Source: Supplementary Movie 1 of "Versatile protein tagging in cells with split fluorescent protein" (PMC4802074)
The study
The authors tag proteins in living cells with a short piece of GFP (GFP11). It fluoresces only after joining the rest of the protein (GFP1-10), expressed separately in the same cell. They also test GFP11 tags repeated in tandem.

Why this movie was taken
To try the seven-repeat tag on intraflagellar transport (IFT), the carriage of particles along the microtubules of the primary cilium. Live mouse IMCD3 cells, kept in serum-free medium beforehand to favour cilia, filmed by TIRF microscopy at 37 °C. Left ("GFP"): IFT20 fused to ordinary GFP. Right ("GFP11 x7"): IFT20 fused to seven GFP11 copies, plus GFP1-10. Greyscale signal in both panels is green fluorescence reporting IFT20; the panels show different cells. The elongated structure is a primary cilium; which end is its base is not labelled. The printed clock runs from 0 to 49 s. The caption says one image every 50 ms, but clock and frame count suggest about 0.1 s per distinct frame. No scale bar; whether display contrast matches between panels is not stated.

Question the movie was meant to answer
How does IFT20 signal appear and behave along the cilium over time with each of the two labels?

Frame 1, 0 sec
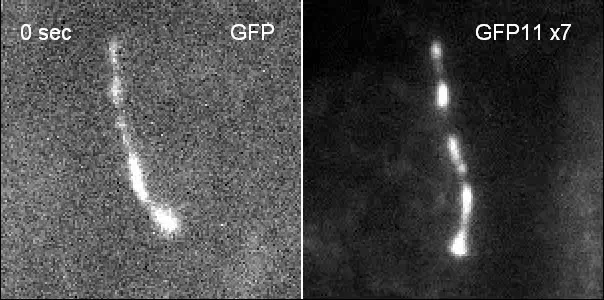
Each of these kidney collecting-duct cells has built a primary cilium, a microtubule-cored antenna that cannot make its own protein and so depends on IFT. From other work, IFT20 belongs to the IFT-B complex, which assembles with IFT-A into trains; kinesin-2 hauls them to the tip, dynein-2 brings them back, and a reserve pool gathers at the base. The experiment asks whether IFT20 carrying seven GFP11 sites, each able to capture a GFP1-10, still enters trains and travels, and whether the extra fluorophores per molecule make those trains easier to follow.

At the start, IFT20 already occupies the whole visible cilium in both cells. The GFP11 x7 cell concentrates it in four or so separate spots and short streaks with dim gaps between them, as expected if it rides in discrete trains rather than diffusing freely. The single-GFP cilium is patchy too, but its fainter stretches barely clear the noise. In both, IFT20 is densest at one broadened end, probably the basal pool, although a swollen tip could also accumulate it. The tandem tag's cleaner signal fits more fluorophores per IFT20, but expression and display contrast may differ between cells. One frame cannot tell moving trains from stalled ones.

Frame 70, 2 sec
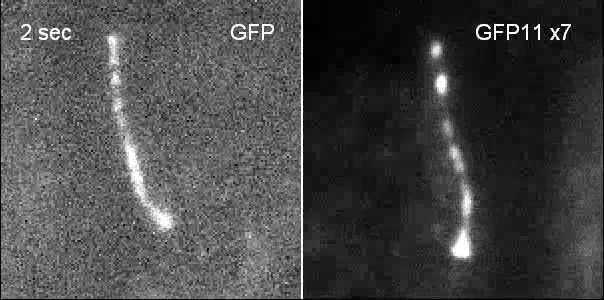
IFT20 in the GFP11 x7 cilium is now clearly being hauled, so at least some of the tagged protein is working cargo in moving trains. The bright spot in the narrow-end half separates into two. Its leading part advances in fairly even steps and joins the signal at the narrow tip in roughly 1.5 s, having covered about a fifth of the cilium. Such steady, directed progress fits a motor walking on microtubules better than diffusion. If the broad end is the base, this is kinesin-2 traffic, and the tip brightens as it arrives.

Two more trains follow. One runs from just below mid-cilium and catches the lagging trailing part of the split spot by about 2 s, which is why the spot there is so intense. Another climbs from near the broad end almost to mid-cilium. Both cover about 15-17% of the cilium's length per second, so the same motor probably pulls them. I cannot follow a return train with confidence. The broad end stays densely stocked with IFT20, as a reservoir would.

Single-GFP IFT20 also shifts tipward: faint beads in the far half advance together at a similar pace and its tip brightens, although noise makes each one uncertain.

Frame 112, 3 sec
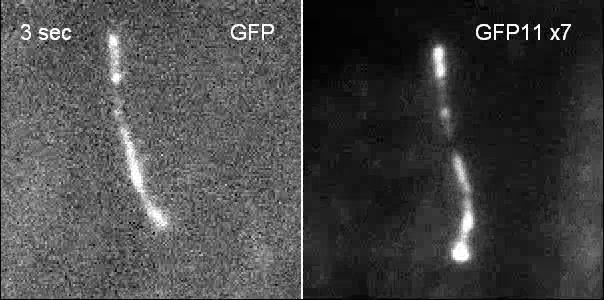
IFT20 in the GFP11 x7 cilium keeps arriving at the narrow end. The intense spot just short of that end, where the train from mid-cilium has caught the trailing part of the earlier split, loosens into a streak that joins the tip signal within about half a second. Its dimming therefore need not mean lost protein, only that overlapping trains have spread out.

A smaller cluster then breaks from the front of the mid-cilium streak, crosses the widening gap and advances tipward. It is the train that climbed from near the broad end, and it holds about 17% of the cilium's length per second throughout, so one kinesin-2 train has now been followed over more than half of the cilium.

Nearer the broad end, the signal left behind may edge back toward that end, as dynein-2 return traffic would, but the beads there are too crowded to link into a single train. The end itself stays stocked.

Single-GFP IFT20 also clears from part of the far half and gathers toward the tip. This suggests that tipward runs continue there, though none is isolated.

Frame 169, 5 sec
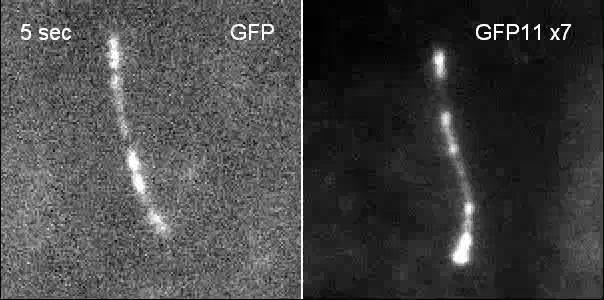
IFT20 in the GFP11 x7 cilium now gives the best case so far for two-way traffic. The small cluster advancing across the gap reaches the tip group early in the interval. Soon afterward a compact body separates from the base-facing side of that group and backs away at about 18% of the cilium's length per second, leaving a widening clear stretch. If the narrow end is the tip, this is probably dynein-2 return traffic.

Another spot leaves the mid-cilium streak and advances tipward toward the returning one. The two close up and fuse, so which continues in which direction is uncertain. Behind them, a third spot advances about 5% of the cilium's length every third of a second, much like the earlier tipward run, as expected of the same motor.

At the broad end, IFT20 spreads a little up the shaft by the end, either from a train loading or from one arriving.

Single-GFP IFT20 breaks into beads and regroups. One bead probably runs outward from mid-cilium at a similar pace in about a second, but it is faint and soon blends into its neighbours.

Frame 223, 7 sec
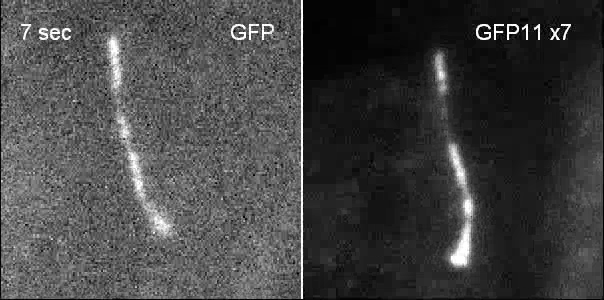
IFT20 in the GFP11 x7 cilium now shows trains probably passing on the same axoneme. The third spot keeps its tipward pace, about 5% of the cilium's length every third of a second, and is closing on the tip group by the end. Meanwhile a body stretches out of the tip group and heads toward the broad end. The two meet about a third of the way down, brighten as they overlap, then draw apart. One part continues tipward, while an elongated part reaches mid-cilium, leaving a clear gap behind it. Collision and reversal would look similar, but the maintained tipward pace favours passing. The baseward run looks slightly faster, about 20% of the length per second against 17%, too small a difference between two runs to separate the motors.

Near the broad end, IFT20 extends well up the shaft around 6 s, then breaks into separate pieces. Returning trains and newly loaded ones probably overlap here.

Single-GFP IFT20 partly refills the far half as its mid-cilium cluster spreads. From about 6 s one bead seems to advance through that half toward the tip, a probable tipward train, though slower than those in the GFP11 x7 cilium.

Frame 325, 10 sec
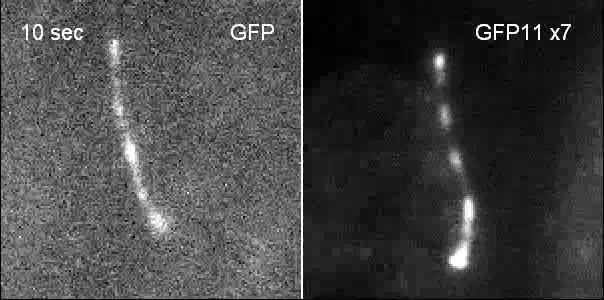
IFT20 in the GFP11 x7 cilium keeps moving in both directions, but the body that had returned to mid-cilium slows down. It had covered about 20% of the cilium's length per second above mid-cilium; below it, the pace drops to about 10% and then 5%, and the body spreads into a bright streak that merges with signal already there. Tipward trains do not slow in this stretch, so foreshortening of the cilium is an unlikely cause. Weaker dynein-2 drive, queueing above the base or overlap of several returning trains could each explain it.

As that body withdraws, a small spot leaves its tip-facing edge and runs to the tip group at about the earlier tipward pace, as expected of kinesin-2. A second spot backs out of the tip group toward it. They coincide and brighten about 30% of the way down, then signal spreads on both sides, so this is probably another passing. Later, another spot appears to leave the tip group baseward.

Single-GFP IFT20 regathers at mid-cilium, and a body there drifts slowly toward the broad end, probably return traffic. From about 10 s a separate bead sets off tipward from the lower shaft.

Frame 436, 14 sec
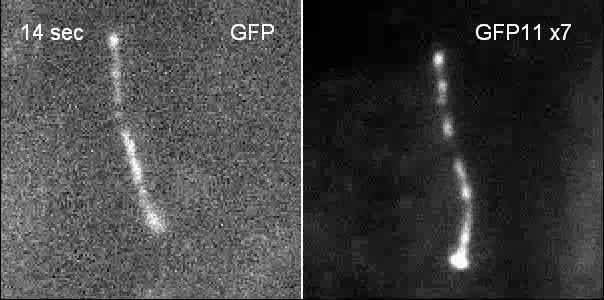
IFT20 in the GFP11 x7 cilium now arrives at the narrow end as a succession of trains. The mid-cilium spot advances in fairly even steps and reaches the tip group within about 2.5 s. Behind it, a second spot probably separates from the lower-shaft signal and follows at a similar pace, nearing the tip by the end. If the broad end is the base, kinesin-2 is launching trains before earlier ones have finished their run. A fainter body probably backs out of the tip group near 13 s and crosses these arrivals. Such departures help explain why the tip group does not build up.

The bright lower-shaft streak is still the slowed return train. It creeps toward the broad end at about 5% of the cilium's length per second and thins as it nears the pool.

Single-GFP IFT20 now gives a traceable train of its own. The bead from the lower shaft passes mid-cilium by about 11.5 s and joins the tip by about 14 s, covering some 65% of the length at roughly 15% per second, the pace seen with the tandem tag. It meets a slower body moving baseward near 11.7 s, and each keeps its direction, so both labels report two-way traffic.

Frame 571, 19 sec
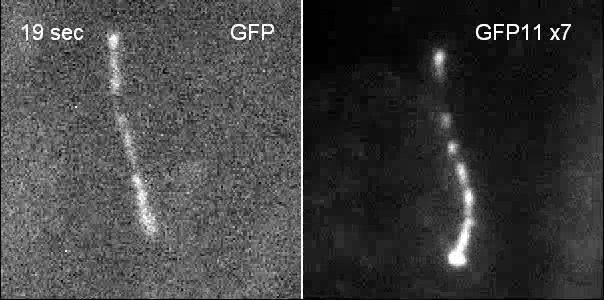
IFT20 in the GFP11 x7 cilium keeps running both ways, and one tipward train can be traced from the lower shaft to the narrow end. It emerges from the streak below mid-cilium, covers roughly two-thirds of the cilium's length in about 4 s, and joins the tip group near 18 s, close to the earlier tipward pace. It meets return traffic twice. Near 15.5 s it brightens at mid-cilium, probably as it crosses a faint body coming down. Around 16 s another body separates from the tip group and backs toward it. They coincide and brighten about a quarter of the way down, then separate, one part reaching the tip and the other mid-cilium. As before, passing of kinesin-2 and dynein-2 trains fits better than reversal.

The lower shaft, which had thinned, refills with a dense streak that later breaks into a row of beads, probably new departures mixed with returning trains. Tipward spots keep leaving it, while the tip group stays compact, suggesting that departures roughly balance arrivals.

Single-GFP IFT20 opens and fills a gap toward the tip. One bead probably runs tipward from below mid-cilium at 17-18.5 s, at about the same pace as the GFP11 x7 trains, and meets a short baseward run.

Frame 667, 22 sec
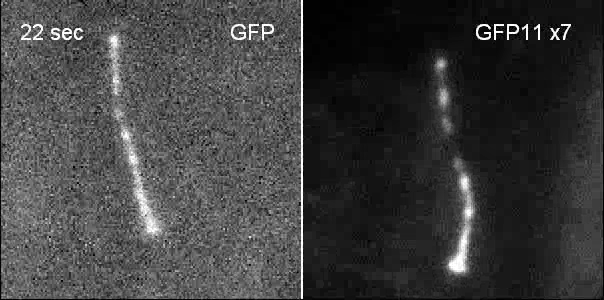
IFT20 in the GFP11 x7 cilium shows a particularly clean sequence of tipward runs. One spot from just tipward of mid-cilium advances in fairly even steps, covers about 40% of the cilium's length in roughly 2.5 s, and joins the tip group. A second train follows at nearly the same pace, and a third, fainter spot probably trails it. Their spacing stays nearly constant once they separate, as expected of successive kinesin-2 trains with similar drive.

The tip group loses nearly half its signal between 19 and 20.5 s, before the first of these arrivals partly restores it. A faint body leaves it baseward, meets the first advancing spot near 20.2 s about 30% of the way down, and probably continues to mid-cilium by 21.2 s at about 20% of the length per second. Dynein-2 export probably outran delivery for that moment.

Nearer the base, a bright segment shifts toward the broad end from about 20 to 21.5 s, probably the return train that left the tip at 16 s. It too moves more slowly below mid-cilium, about 11% of the length per second against 18% above.

Single-GFP IFT20 forms brief beads in the far half and at mid-cilium, but none sustains a traceable run.

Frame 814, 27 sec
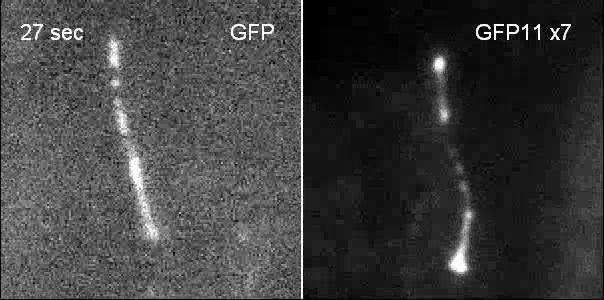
Trains in the GFP11 x7 cilium keep delivering IFT20 to the narrow end while the lower shaft runs low. One spot probably travels from below mid-cilium to the tip group in a little over 3 s, with at least one more close behind. Similar spacing makes their identities easy to swap, so the best evidence is a later, more isolated spot. It leaves the lower shaft and covers about 30% of the cilium's length in roughly 1.6 s, close to earlier kinesin-2 runs.

The tip group finishes compact and far brighter than at the start, probably because several arrivals briefly outpaced departures. No return train can be followed from it. Near the broad end, the dense streak moves as a body toward the stocked pool at only about 4% of the length per second and merges with it. This is probably slow returning IFT20, and with few new returns behind it the lower shaft dims. Tipward beads still leave at about the usual intervals, so the dimming does not show that departures have stopped.

Single-GFP IFT20 ends in separate segments, brightest below mid-cilium, but their direction remains unresolved.

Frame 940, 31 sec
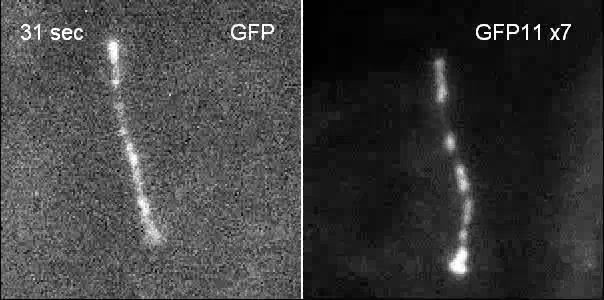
IFT20 in the GFP11 x7 cilium sends out a return train that can be followed well past mid-cilium. The arriving spot reaches the bright tip group within about a second. By 28 s a streak extends baseward from that group, and by 29 s it has detached, leaving the tip dimmer, as expected if dynein-2 carries off stock that arrivals had built up. It travels at about 15% of the cilium's length per second.

Meanwhile a spot from the lower shaft climbs toward it. They overlap and brighten just tipward of mid-cilium at about 29.5 s, then part: one portion nears the tip group by 31 s at roughly the earlier kinesin-2 pace, while the other continues to mid-cilium. There it brightens again near 30.7 s as a further tipward spot crosses it, probably a second train passing it.

The lower shaft, thin at first, refills with distinct beads that climb out of the basal pool in close succession.

Single-GFP IFT20 thins between mid-cilium and its brighter far end, where a bead may advance tipward for about 1.5 s. In the lower shaft a bright body creeps toward the broad end, slowly like the returning bodies in the GFP11 x7 cilium.

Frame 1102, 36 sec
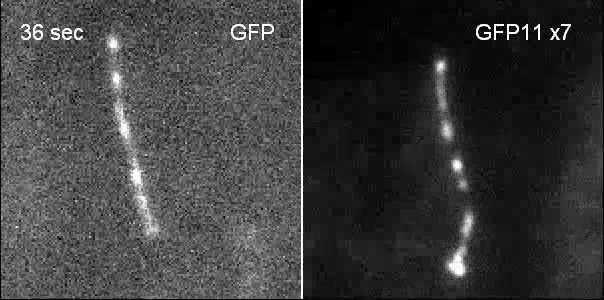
Trains in the GFP11 x7 cilium keep moving IFT20 toward the narrow end in close succession. The spot tipward of mid-cilium, left over from the last passing event, joins the tip group by about 33 s. A second train can probably be traced from the lower shaft past mid-cilium over the next 2 s or so, at about the earlier kinesin-2 pace, although closely spaced neighbours could be confused with it.

Return traffic accompanies them. The tip group brightens at 33 s, and from about 33.7 s a body leaves it and backs through incoming trains to roughly 60% of the way up by 36 s, at about 12% of the length per second. The train that left the tip at 28 s reaches the lower shaft by 33 s and is then lost beside the basal pool, so it was probably followed through most of its return. Another patch, about two-fifths of the way up, hardly moves from 34 to 35.5 s, then edges baseward; a paused train or repeated crossings could explain it.

Single-GFP IFT20 sends a traceable train tipward, covering about 40% of the length from 31 to 33.7 s at the usual pace. It ends in unusually distinct beads, one lingering near the tip from 34 s.

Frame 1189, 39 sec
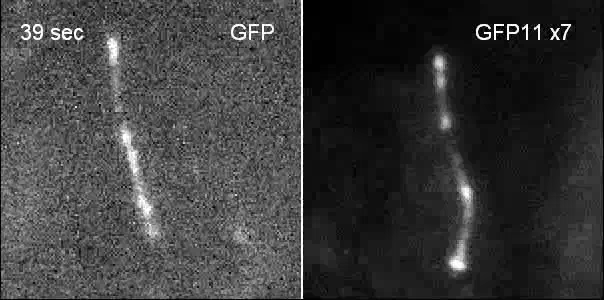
IFT20 in the GFP11 x7 cilium now probably travels tipward as a convoy of at least three trains. The spot tipward of mid-cilium runs into the tip group by about 38 s. Behind it, a train from the lower shaft passes mid-cilium and covers about 40% of the cilium's length in 2.5 s, although it may blur with neighbours on the way. The last and brightest emerges just above the basal pool near 37 s. It sets off slowly, at about 8% of the length per second, half the usual kinesin-2 pace. Overlap with a returning train, still loading, or too few engaged motors could each hold it back. The segment above the pool at 36 s also held returning cargo, part of which backs toward the base by 37 s.

The tip group lengthens as arrivals merge. The body that left it near 34 s probably creeps on below mid-cilium. The basal pool dims modestly as the bright train departs, though it remains the densest signal.

Single-GFP IFT20 moves both ways. A body backs from tipward of mid-cilium into the lower shaft between 35.5 and 38.5 s, at about 10% of the length per second, while from 38 s a bead near the tip closes on it and leaves a wide gap behind.

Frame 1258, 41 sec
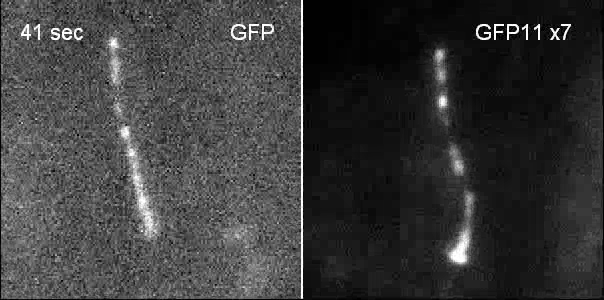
IFT20 in the GFP11 x7 cilium gives one of the longest continuous runs so far. The last train of the convoy, which had set off slowly above the basal pool, more than doubles its pace to about 18% of the cilium's length per second and covers some 40% of the length in a little over 2 s. A brake on its departure has apparently been released, perhaps by clearing return traffic or by engaging more kinesin-2, though the movie cannot say which.

The train ahead of it does not advance cleanly. Its signal stretches and slows to about 5% of the length per second short of the tip group, probably because return cargo overlaps it. The last train reaches that streak near 41 s and emerges bright. By the end an elongated body lies behind it near mid-cilium, either a dynein-2 train that has passed it or a new departure from the lower shaft.

The basal pool, dim at the start, brightens and finally extends up the shaft, consistent with returning IFT20, new loading or both.

Single-GFP IFT20 brightens at the tip near 40 s, as expected if the bead that was closing on it arrived. The gap behind then partly refills, without a clear new run.

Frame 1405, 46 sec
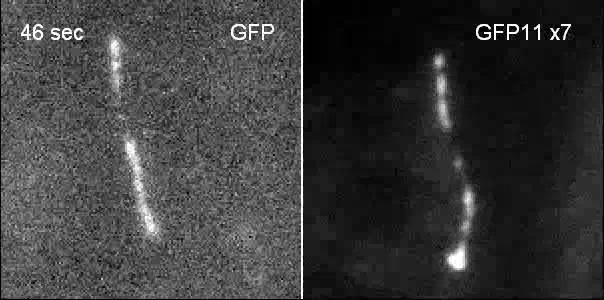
IFT20 in the GFP11 x7 cilium now turns over its tip stock, as arrivals fill the tip group and cargo then leaves it. The leading train slows over its last stretch and joins the tip group by about 43 s. The group brightens and stays compact until about 45 s, then loses nearly half its signal by 46.5 s, while the brightest signal becomes a streak just below it that splits and extends baseward. This is probably dynein-2 cargo leaving while incoming trains overlap it.

The basal extension seen at 41 s included new loading: a bright segment stands clear of the pool at 42 s and can be followed through about 60% of the cilium's length in roughly 3.5 s, near the usual kinesin-2 pace. More beads follow.

Single-GFP IFT20 gives its clearest transport in this interval. One bead runs from mid-cilium to the tip between 42 and 45 s at about 13% of the length per second. A second leaves the shaft above the broad end at 42 s, passes mid-cilium at 44 s and nears the tip by the end, averaging about 15% per second. Ordinary GFP on IFT20 therefore also shows individual kinesin-2 trains here, only fainter, and the wide gap reopens behind them.

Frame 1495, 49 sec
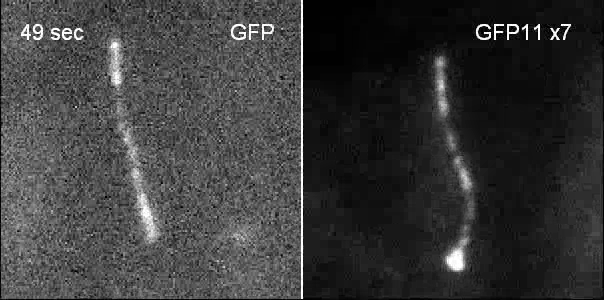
IFT20 in the GFP11 x7 cilium ends the movie with its clearest passing event. The lower part of the streak that had left the tip group at 46 s now stands out as a return train, probably pulled by dynein-2. It backs past mid-cilium, covering about 30% of the cilium's length in roughly 3 s. It runs at about 18% of the length per second at first, then at half that once it reaches mid-cilium, as earlier returning bodies did. Meanwhile a lower-shaft spot climbs nearly 40% of the length in 2.5 s, as expected of kinesin-2. They brighten on meeting near 48 s and part with each keeping its direction, which favours passing over reversal. The lower shaft thins while the basal pool stays stocked.

Single-GFP IFT20 brightens at the tip between 47 and 48 s, as the last of its tipward trains arrives, and another bead probably climbs toward mid-cilium behind it. Both labels thus leave IFT20 working cargo at a similar tipward pace. Trains stand out far better with seven copies here, although expression and display contrast could contribute.

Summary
The primary cilium relies on IFT to carry protein along its microtubules. From other work, kinesin-2 hauls IFT trains to the tip and dynein-2 brings them back. If the broad, densely stocked end is the base, both cilia show this cycle. In the GFP11 x7 cilium, tipward trains run from the first seconds to the last, mostly at 13-18% of the cilium's length per second, including successive trains at 19-22 s and a probable convoy of three at 36-39 s. The convoy's last train leaves the base at about half pace, then speeds up. Bodies return from the tip group at about 4, 6, 16, 28, 34 and 46 s. Above mid-cilium they are about as fast as tipward trains; below it several slow markedly, sometimes to 5% of the length per second. Oppositely moving trains brighten where they meet and then part, probably passing on the same axoneme, most clearly near 48 s. The tip group brightens and dims without steady build-up, so departures probably offset arrivals. In the single-GFP cilium trains are fainter, but several can be followed, best at 10-14 s and 42-47 s.

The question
The movie answers this largely. Seven-copy IFT20 appears as distinct spots and streaks against a dark background (0, 22 and 36 s) and moves both ways, returns often being blurred by overlap. Single-GFP IFT20 also occupies the whole cilium, and its clearest tipward trains cover 13-16% of the length per second, so the tandem tag has no obvious effect on tipward pace here. Slow baseward bodies also appear with single GFP (11-14, 29-32 and 35-39 s). What differs is clarity: trains stand out in any frame with seven copies, whereas with one they must be followed over many frames. With one cilium per label, and expression and display contrast unmatched, the movie cannot show how much of this comes from the extra fluorophores. Without a scale bar or a certain frame interval, absolute speeds cannot be given; IFT20 and other IFT proteins in IMCD3 cells were reported at about 0.4-0.45 µm/s in both directions (PMC4171540).

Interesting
1. Most trains pass without obvious stalling. They may use different microtubule tracks: in *Chlamydomonas*, tipward and returning trains use different tubules of each doublet, and disturbing the tubulin marks that probably sort them makes trains stop when they cross (PMC11770126). Passing is fairly likely, separate tracks in these cilia only a guess. Two-colour photoactivation with super-resolution tracking could test this.

2. Returning IFT20 slows in the half nearest the base, most clearly at 8-13 and 22-27 s, while tipward trains cross the same stretch at full pace. The slowing is clear, its cause unknown: weaker dynein-2 drive, queueing before the base, or trains merging into one body. When the lower shaft thins near 14 and 27 s, such a body has just reached the pool; tipward trains keep leaving at broadly similar intervals, so bursts of loading are not needed to explain it. Photoactivating IFT20 at the tip and following it home, with dynein-2 labelled in a second colour, would separate these.

3. The single-GFP cilium's broad end is large and bent aside at 0 s, but by 22 s it is narrower and the cilium straighter. The base may have moved or the pool shrunk, although bleaching or tilting out of the TIRF field could look the same. The change is clear, its cause uncertain. A second-colour basal-body marker and volumetric imaging would separate these.

